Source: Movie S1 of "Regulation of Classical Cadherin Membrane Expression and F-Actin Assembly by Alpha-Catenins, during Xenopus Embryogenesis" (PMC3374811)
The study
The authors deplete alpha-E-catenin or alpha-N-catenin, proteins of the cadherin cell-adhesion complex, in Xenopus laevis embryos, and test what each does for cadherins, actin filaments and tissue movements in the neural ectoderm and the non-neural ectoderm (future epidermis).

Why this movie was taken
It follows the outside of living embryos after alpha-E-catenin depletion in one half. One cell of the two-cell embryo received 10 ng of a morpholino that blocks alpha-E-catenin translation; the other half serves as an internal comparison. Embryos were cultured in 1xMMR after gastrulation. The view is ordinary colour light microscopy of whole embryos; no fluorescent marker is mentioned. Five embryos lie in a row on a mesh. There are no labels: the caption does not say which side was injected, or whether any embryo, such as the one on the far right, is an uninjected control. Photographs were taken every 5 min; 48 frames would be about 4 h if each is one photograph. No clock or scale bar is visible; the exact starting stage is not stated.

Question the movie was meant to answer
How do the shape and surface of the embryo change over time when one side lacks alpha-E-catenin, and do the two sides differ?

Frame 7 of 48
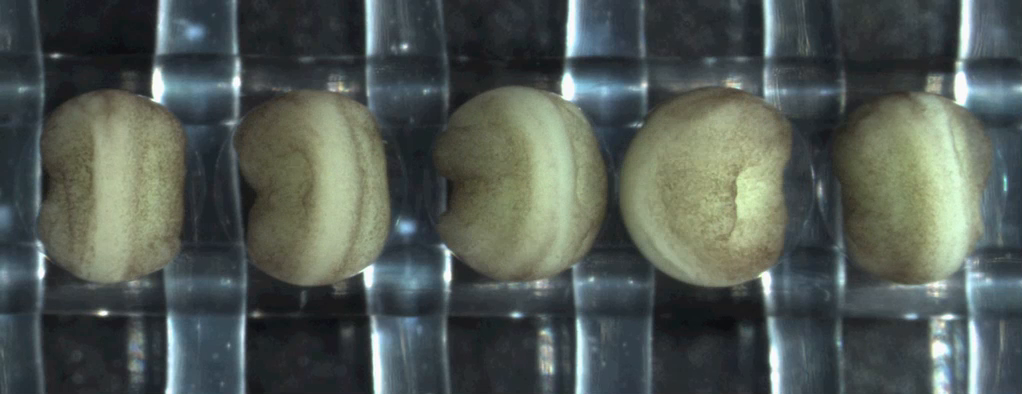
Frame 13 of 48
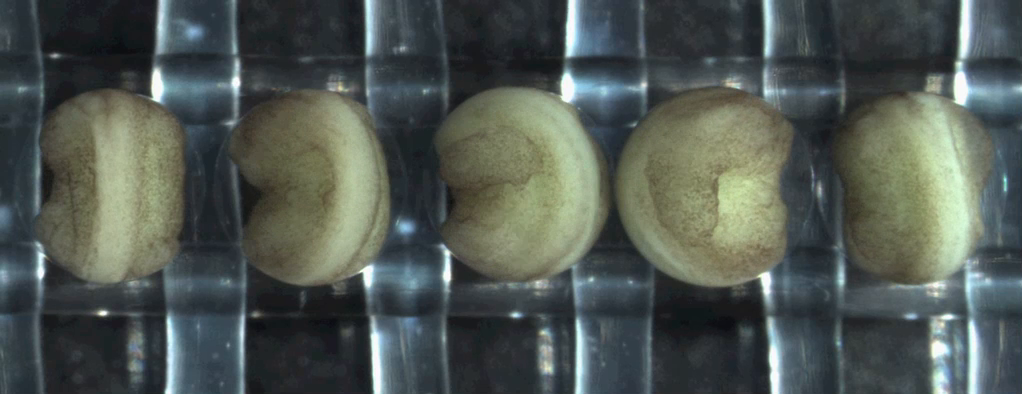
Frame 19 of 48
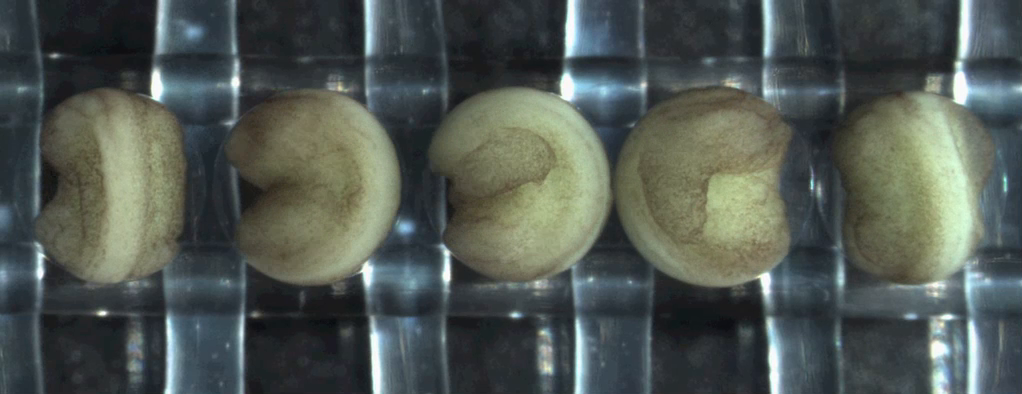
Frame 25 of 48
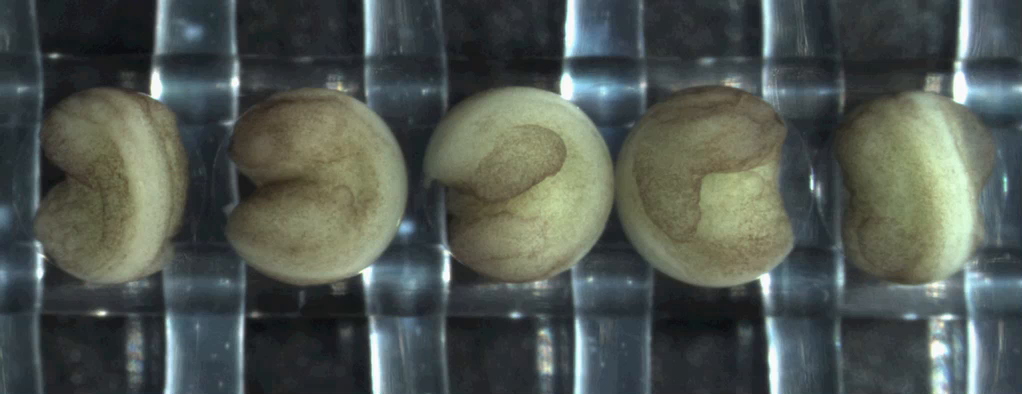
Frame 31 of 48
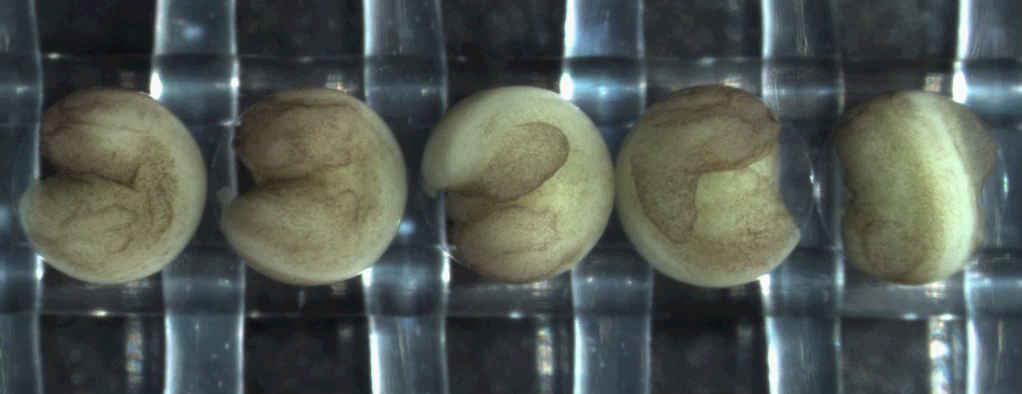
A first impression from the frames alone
The gap neither closes nor runs away. Frames: the sharp pigmented rims bound pale tissue for over 3 h. They neither seal nor retract much, while the rest of the body bends. Known: Xenopus embryonic ectoderm normally heals wounds actively through actomyosin contraction and cell movement. Inference: residual tension and weak closure may balance, or the rim cells may contract individually without passing force around the gap. The exposed tissue also stays coherent, so deep cells may keep enough adhesion while the surface sheet fails. High salt, or a failed blastopore rather than a wound, could also explain it.

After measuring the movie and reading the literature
A pale patch's edge stays put
In one of five frog embryos partly lacking alpha-E-catenin, the left edge of a pale flank patch keeps its place on the tissue for about three hours, but nothing shows that the patch is an open wound, and the edge may simply be the margin of a skin cyst or fold.

What is missing comes first. No section, membrane marker or lineage tracer exists for this patch, the injected side is unmarked, and no control wound was made at this stage. Whether a cell layer is absent, and what holds the edge, are therefore untested. The patch occurs in one of five embryos.

The first reader saw pigmented rims that neither seal nor retract, and proposed tension balanced by weak closure. The fixed edge is half right; the wound is not shown.

The embryo rolls to a side view in its first frames, carrying the patch into sight, so its opening is never recorded. The left rim shifts 45 pixels, but stipple on both sides travels in parallel. From frame 13 to 48 its distances to three of three patch marks end within 1 pixel of where they began, with excursions up to 3.4; at the stated 5 min per photograph this is about 3 h. Earlier, in frames 7-13, the rim-to-patch distances grow by 20-22%. Distances inside the patch grow by 24-26%, so this is turning, not retraction.

The rest is not a lip. The lower side is a gradual change, with a gradient of about 1.7 units per pixel against 7.6 at the left rim. The top edge moves: marks across it approach from 16 to 4 pixels as the head lobe overhangs. Contrast at the left rim falls by two thirds under steady light.

The plainest reading, at about even odds, is folded or cystic epidermis beside paler surface. In embryo 3 two pigmented lobe tips also nearly hold their place. The authors made this movie to show cyst-like structures, and their sections show multilayered depleted ectoderm. One test speaks against it: the upper patch is the smoothest surface measured, so stipple does not prove that pigmented epithelium covers it.

A true defect remains possible, about 30%. Depleted blastulae keep larger open areas an hour after cap removal in 1xMMR, F-actin is lower in depleted epidermis, and normal late-blastula wounds close 80% in 30 minutes. Stage and wound type differ. The added idea that deep cells keep adhesion finds no support at blastula stage, where depleted deep cells round up.

The sheet behind the rim narrows by about a fifth under rough models, though less near the rim; this is not evidence of force.

Verdict: a stable tissue boundary in one embryo, probably part of the reported cyst phenotype. Low interest.

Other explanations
1. Stalled or healed-over superficial defect exposing pale deep cells (about 30%). For: scalloped edge, smooth bright upper patch; Fig. 3D, larger open areas in depleted blastulae 1 h after cap removal in 1xMMR; Fig. 8A-C, lower F-actin. Against: no opening or recoil seen, no sharp lower lip; Fig. 5F, E-cadherin stays on junctions of depleted epidermis.
2. Natural pigment boundary sharpened by a crease (about 12%). For: graded lower side, rim fixed on tissue. Against: very abrupt left edge; 0 of the other 4 embryos has a bright patch like it.
3. Failed blastopore or extruded yolk (about 4%). For: body bent round a notch. Against: it lies on the flank in this view; the hidden side cannot be checked.
4. Balance of tension against weak closure, or rim cells contracting without passing force (about 3% as stated; it would also need rival 1). For: static rim, narrower sheet. Against: no force, recoil, myosin or F-actin was measured at the rim. The reader's added idea that deep cells keep adhesion is not supported by Fig. 11B and D, where depleted deep cells of the blastula round up and fall away; that is an earlier stage, so it does not settle it.
5. Imaging artefact for the rim itself (about 1%). Small drift and no repeated frame; roll explains the apparent shift and the early widening.

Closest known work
PMC3374811 (source, opened): nearest. Same embryos and depletion; reports cysts, multilayering, low F-actin, and at blastula stage poorer closure of a cut wound in 1xMMR. Differs: this patch is not described; its wound test is a cut wound at another stage.
PMC3820245 (opened): late-blastula superficial wounds close 50% in 10 min, 80% in 30 min, the rest in nearly 90 min; spred1 leaves a gaping wound. Differs: true wounds, 3/4 NAM, no alpha-catenin.
PMC12516192 (opened): wound lysate and ATP contract Xenopus epithelium. Differs: no alpha-catenin loss or stalled gap in the passages read.
PMC3800127 (abstract only, not opened): Par6b in layered Xenopus epidermis; related tissue only.
Left as new: only that, in 1 embryo, one patch margin stays fixed to the tissue for about 3 h, which does not by itself add a mechanism.

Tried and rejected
Patch area as a test of closure: rejected; roll enlarges it and later segmentation leaks. Raw rim position: rejected; both tissues share the 45 px shift. Early rim retraction: tested in frames 7-13 and not supported, since inside-patch distances widen as much. Lamp dimming as cause of fading: rejected from mesh lightness; tilt not excluded. Stipple as proof of intact epithelium over the upper patch: rejected, that region is the smoothest measured; an absence of stipple does not prove bare deep cells either, since embryo 3's pale ground has similar texture (SD 1.13-1.19 against 0.91-1.62). Spherical unrolling is a rough check only. Dense flow may smooth across the rim, so independent templates were used. Six literature searches found no static spontaneous epidermal gap in alpha-catenin-depleted Xenopus; they cover open titles and abstracts only.

